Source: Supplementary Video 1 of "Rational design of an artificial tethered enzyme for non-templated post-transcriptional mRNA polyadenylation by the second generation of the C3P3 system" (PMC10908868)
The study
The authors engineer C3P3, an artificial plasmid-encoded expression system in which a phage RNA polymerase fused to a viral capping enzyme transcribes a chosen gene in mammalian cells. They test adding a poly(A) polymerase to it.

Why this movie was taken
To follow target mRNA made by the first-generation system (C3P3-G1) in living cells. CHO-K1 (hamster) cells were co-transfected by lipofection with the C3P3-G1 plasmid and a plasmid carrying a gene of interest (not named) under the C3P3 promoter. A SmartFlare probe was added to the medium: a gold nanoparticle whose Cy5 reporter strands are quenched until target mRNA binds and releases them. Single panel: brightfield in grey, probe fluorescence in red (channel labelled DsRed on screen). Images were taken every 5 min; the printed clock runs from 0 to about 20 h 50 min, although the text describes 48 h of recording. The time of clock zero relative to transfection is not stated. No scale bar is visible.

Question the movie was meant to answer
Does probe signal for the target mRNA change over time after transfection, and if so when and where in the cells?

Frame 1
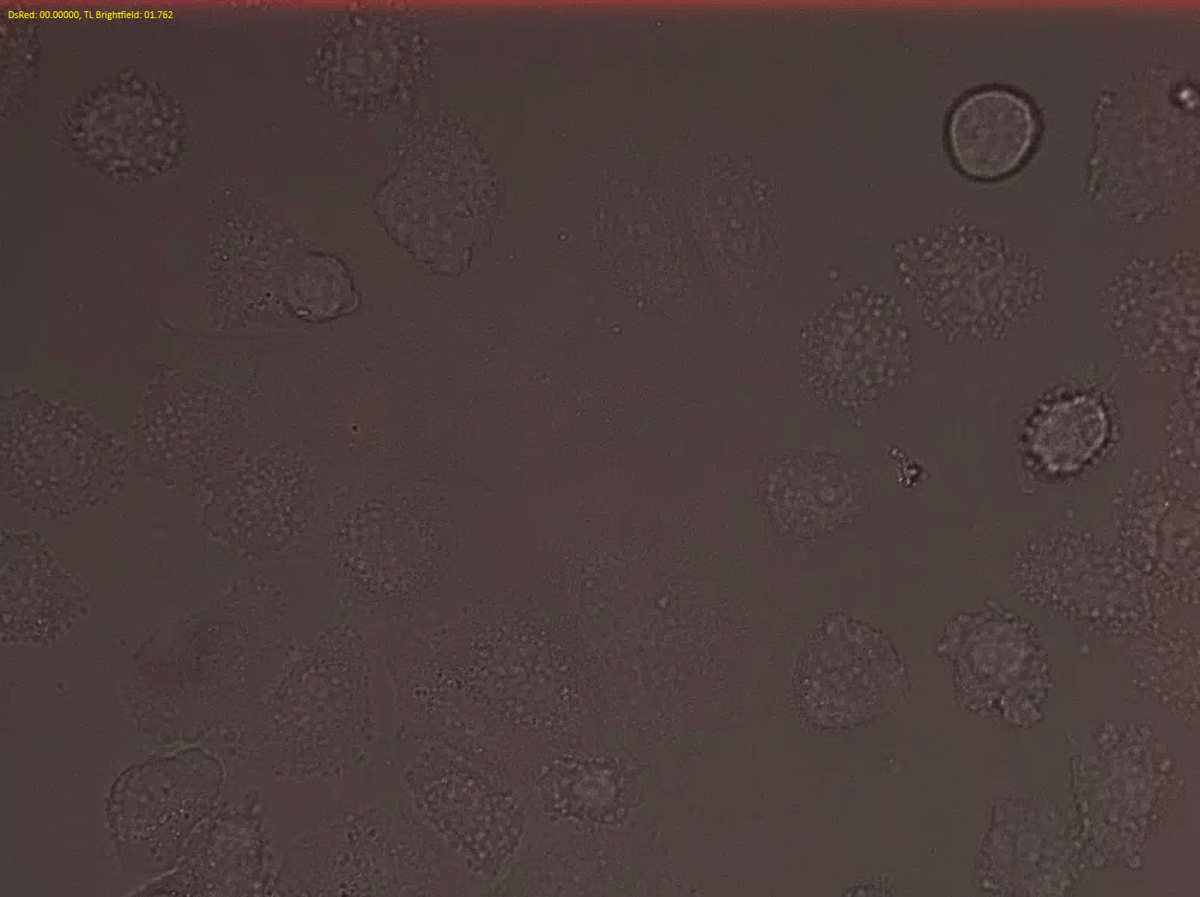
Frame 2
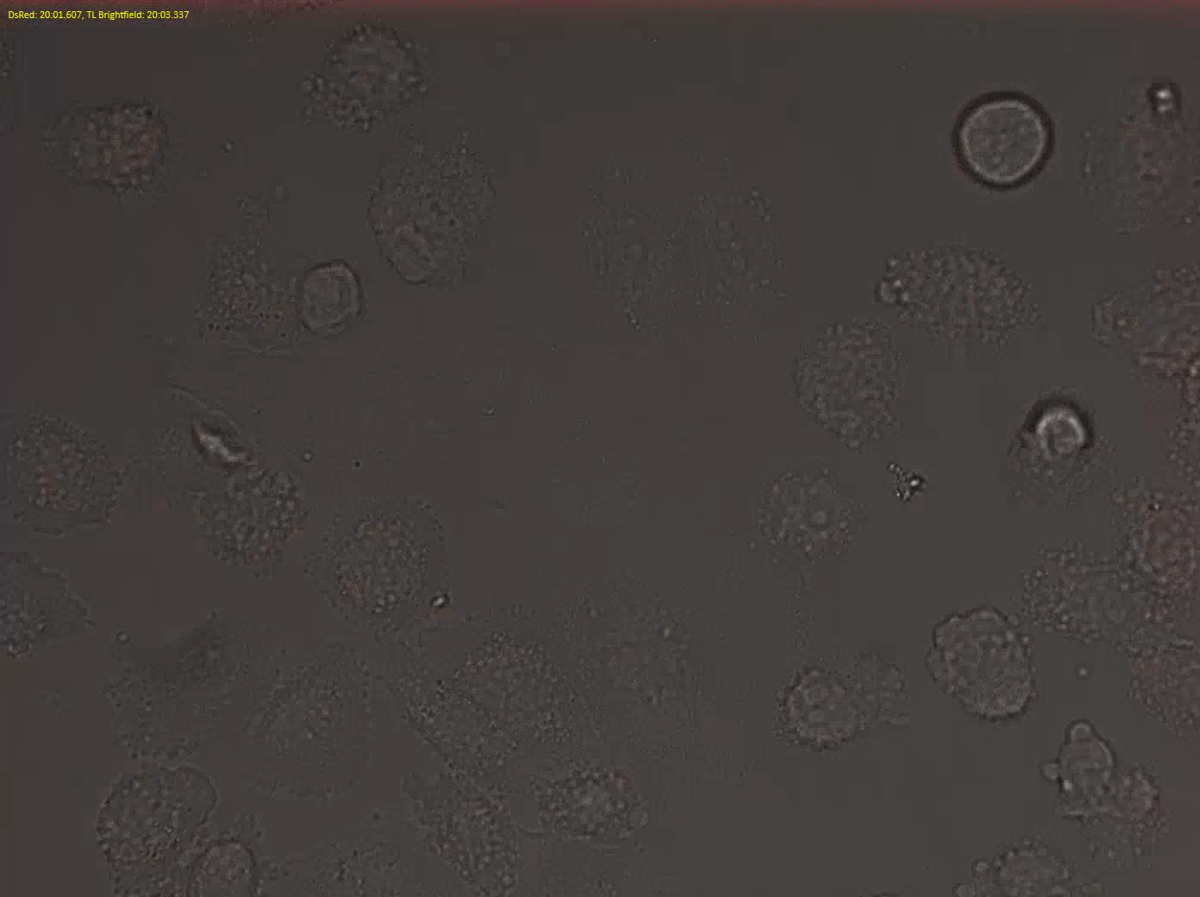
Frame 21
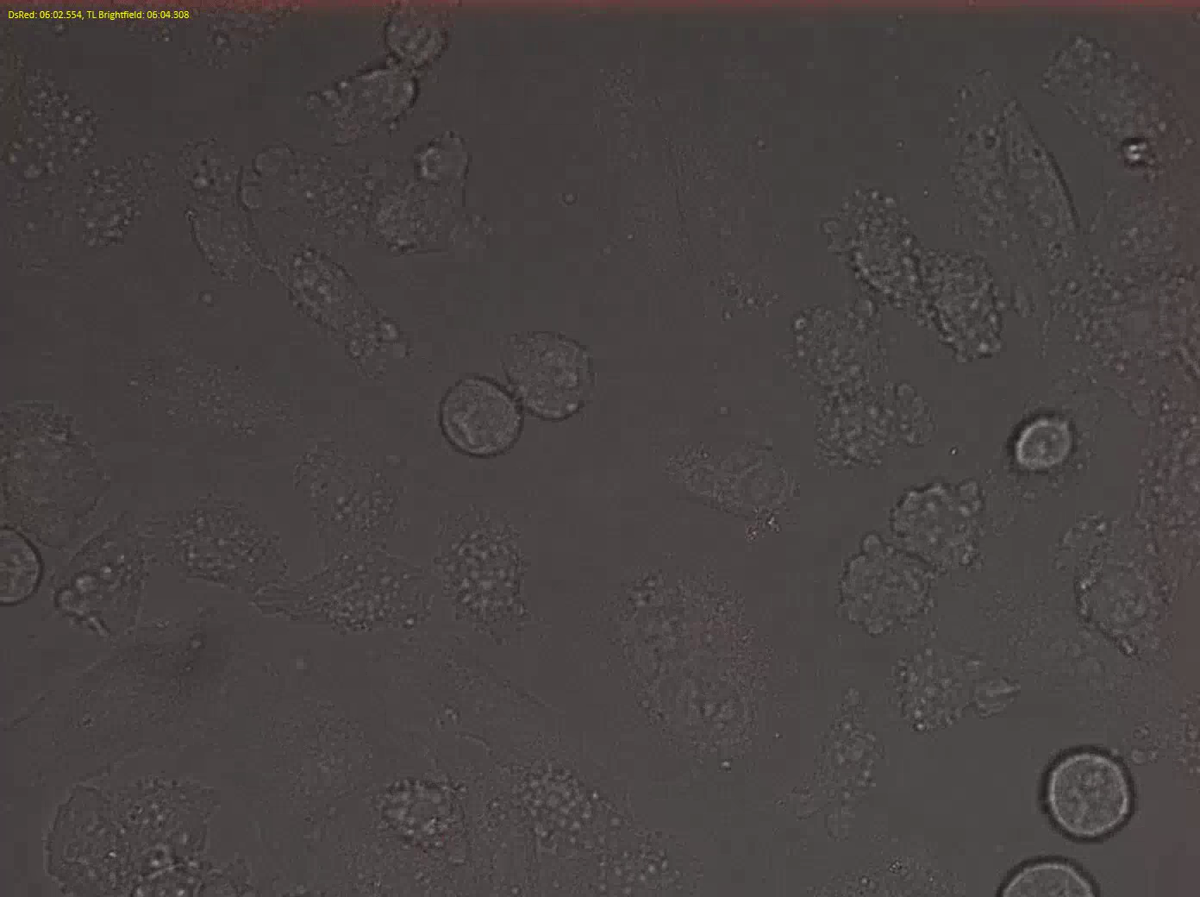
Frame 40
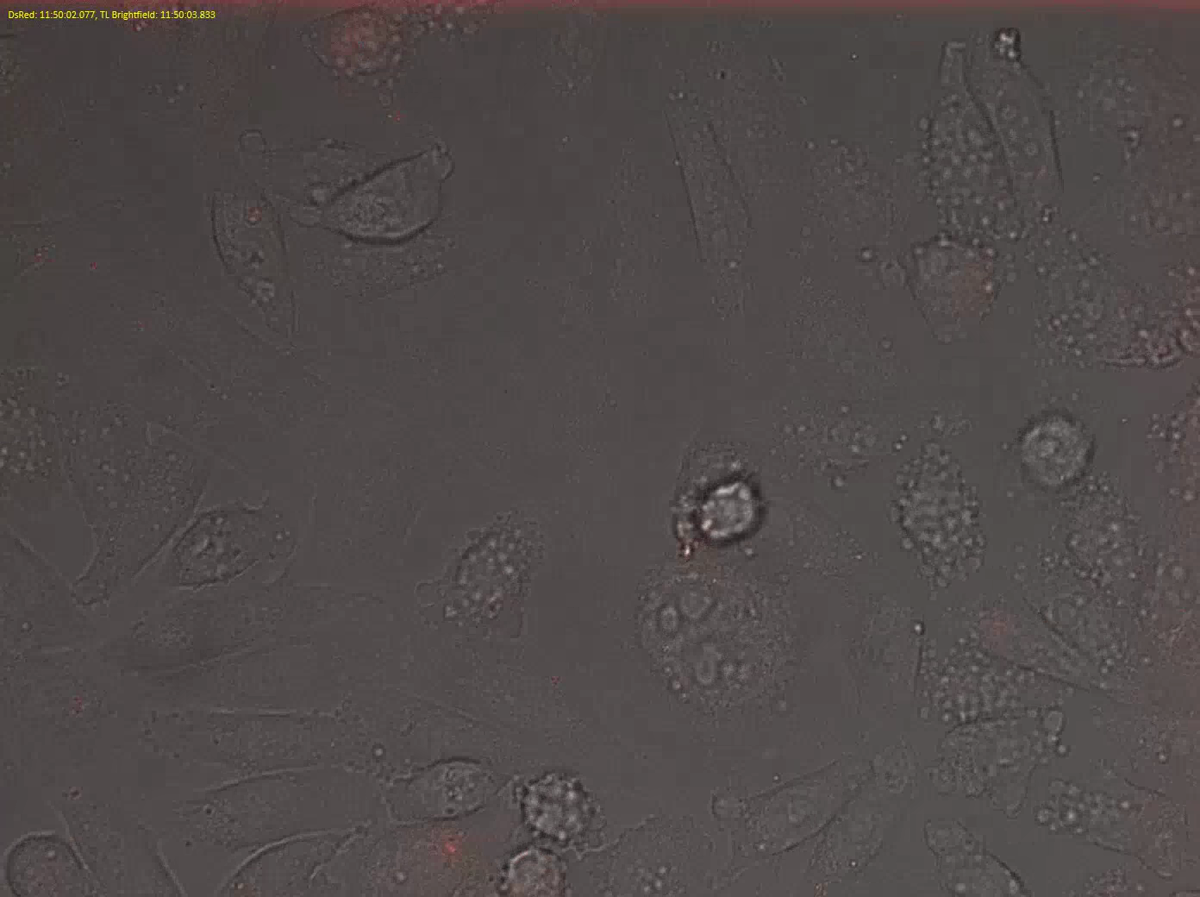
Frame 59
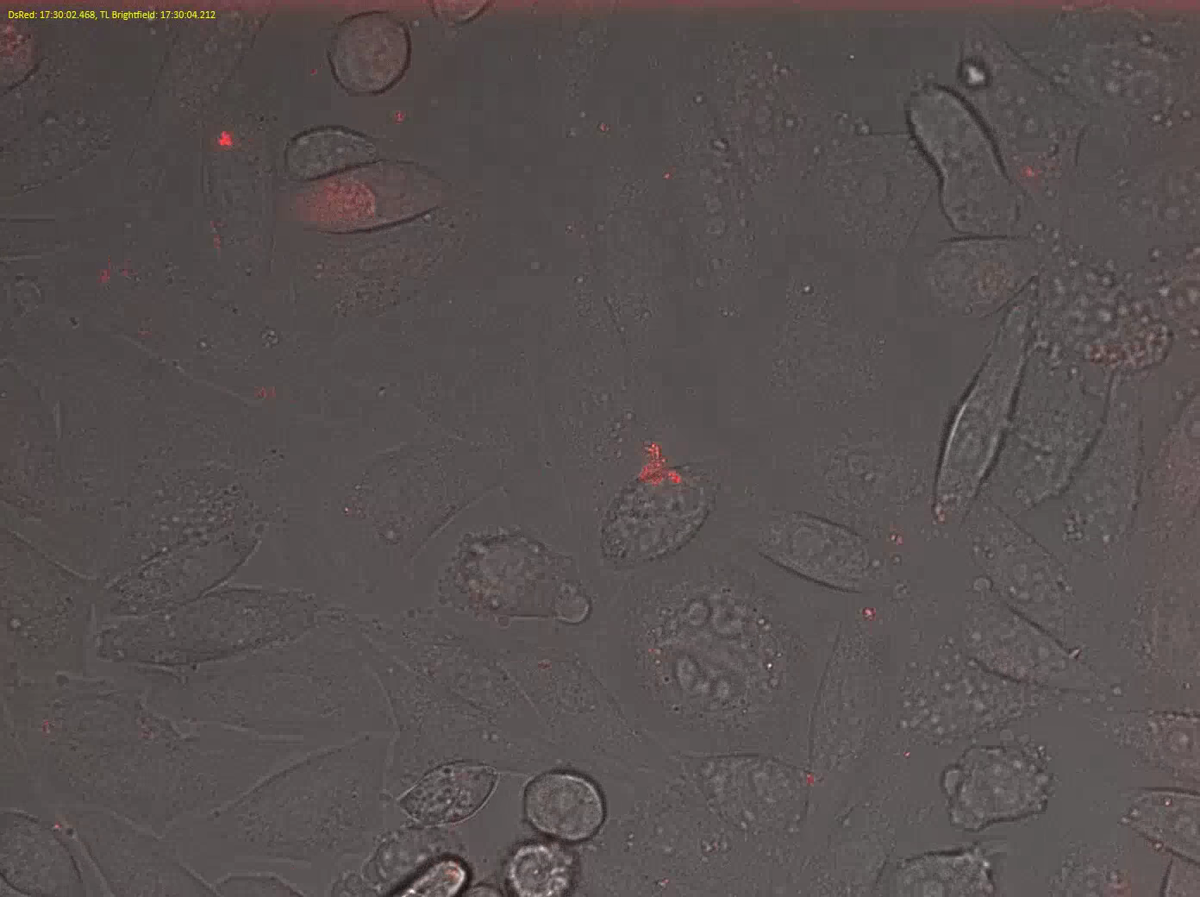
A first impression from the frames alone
A grain cluster at a cell edge is visible for hours before it gains Cy5 signal. Seen: a refractile grain cluster sits at this cell's margin from about frame 5 and stays there in frames 9, 13, 18, 21 and 22 with little or no Cy5. Signal appears on it by frame 26 and is stronger by frame 30. It later protrudes from the cell and ends outside the dying cell. Inference: the grains probably arrived dark, as lipoplex or probe aggregates, and lit up later in place. Slow extracellular strand release, nuclease action or progressive probe capture could do this without target mRNA. This is a built-in false-positive kinetic: a delayed rise of several hours, like that expected of expression.

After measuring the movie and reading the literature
Stray debris picked up dark, later glows
In one tracked case, a clump of grains that began as free debris was picked up by a moving cell, stayed dark for about six hours, and then lit up in the same probe colour the authors read as newly made mRNA.

The deciding controls do not exist here: no scrambled probe, no untransfected cells, no probe-plus-lipoplex field, no z-stack, no second movie. What follows is one tracked object, with its cause untested.

A SmartFlare probe should glow when target mRNA in the cytoplasm displaces its Cy5 strand. One of the first things to glow in this movie began as debris outside any cell. At clock zero and 20 min a refractile clump lies free beside a spread cell. The cell reaches it at 40 min, it overlies the cell at 1:01, and from 1:20 it rides on the lower margin. It can be followed in every frame to frame 39. The reader's observation therefore holds, with two corrections: the clump is seen arriving dark, and onset is frame 23, not 26.

Red on the grains is at background through frame 22 (6:20), 2.5 grey levels above it at frame 23 (6:40) and 15.5 at frame 32 (9:20), while the adjacent cell body stays within about one level. Small early values in frames 5-11 are shared with the cell body and so are not specific. Field background is constant, and the focus change came 90 min before onset. Compression hides signals below a few grey levels.

When the cell rounds and breaks up, the red clump sits on a stalk outside the body, and by frames 46-48 it is on a neighbouring cell. This favours surface attachment, but engulfment is not excluded.

The generalisation fails or is open. Of two large debris clumps followed, one lit and one stayed dark, so time in the medium is not enough. Of five early red sites traced, only this one had a long-lived dark precursor; two had ambiguous small grains and two had none found. Several sites began to redden between frames 21 and 25, which real expression or ageing probe would equally give.

I put about 60% on slow probe capture or strand release on the aggregate without cytoplasmic mRNA, 25% on uptake with vesicular degradation, and 10% on real mRNA. That the grains are lipoplex is inference from the protocol.

The paper reports 'clusters of fluorescent dots' from eight hours as mRNA synthesis. That SmartFlare signal can follow uptake and not transcript is published (PMC5600982), as is slow breakdown of DNA-gold conjugates in cells (PMC12203632). The addition is a single time-resolved case. It cautions against reading every cluster as expression, and does not show that C3P3 fails.

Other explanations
1. Grains endocytosed and probe degraded or unquenched in vesicles, about 25%. For: the clump overlies the cell in frame 4, lighting follows contact by about 6 h, vesicle trapping of SmartFlares is reported, and debris without the same cell contact or uptake need not light. Against: the clump stays at or beyond the cell edge and ends on a stalk, then on a neighbour. No z-stack, so not excluded.
2. Genuine target mRNA in or leaking onto the clump, about 10%. For: red appears at several sites between frames 21 and 25, and two early sites had no dark precursor. Against: the signal follows a pre-existing outside object and the adjacent cell body stays flat.
3. Focus, gain or compression artefact, about 5%. Against: constant background, early focus change, dark second clump. A sub-threshold earlier signal remains possible.
4. Different early and late objects, under 3%: tracking argues against it.

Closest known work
Nearest opened: PMC5600982 'SmartFlares fail to reflect their target transcripts levels' (passages read). Same: Cy5 SmartFlare signal does not track target transcript level but follows uptake; it cites vesicle trapping and discusses nuclease release, while noting that its own preliminary chloroquine data did not favour lysosomal degradation. Different: flow cytometry of populations, no extracellular clump followed in time.

PMC12203632 (passages read). Same: DNA-gold conjugates are trapped in endosomes and come apart over hours (reported half-lives about 3.7-63 h). Different: lifetime imaging inside HeLa and RAW264.7 cells, no transfection debris.

PMC7002702 (abstract only): SmartFlare sorting depends on incubation time and uptake capacity. PMC2699663 (abstract only): lipoplex properties and uptake; background only.

What is left as new: one tracked object showing an expression-like delay on debris that began outside the cell. My searches found no paper showing this.

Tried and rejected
Different early and late objects: tracking argues against. Focus change as the cause: contrast fell 90 min earlier. Display rescaling: background red constant. Rise of the whole cell: cell body flat. 'All debris lights up': came out against, 1 of 2. 'Early red spots generally start as dark clumps': not supported, 1 of 5 clear, 2 of 5 ambiguous, 2 of 5 none. Frame 1 red not used, whole background raised. The first script failed on an import. A request for Supplementary Information 1 failed.

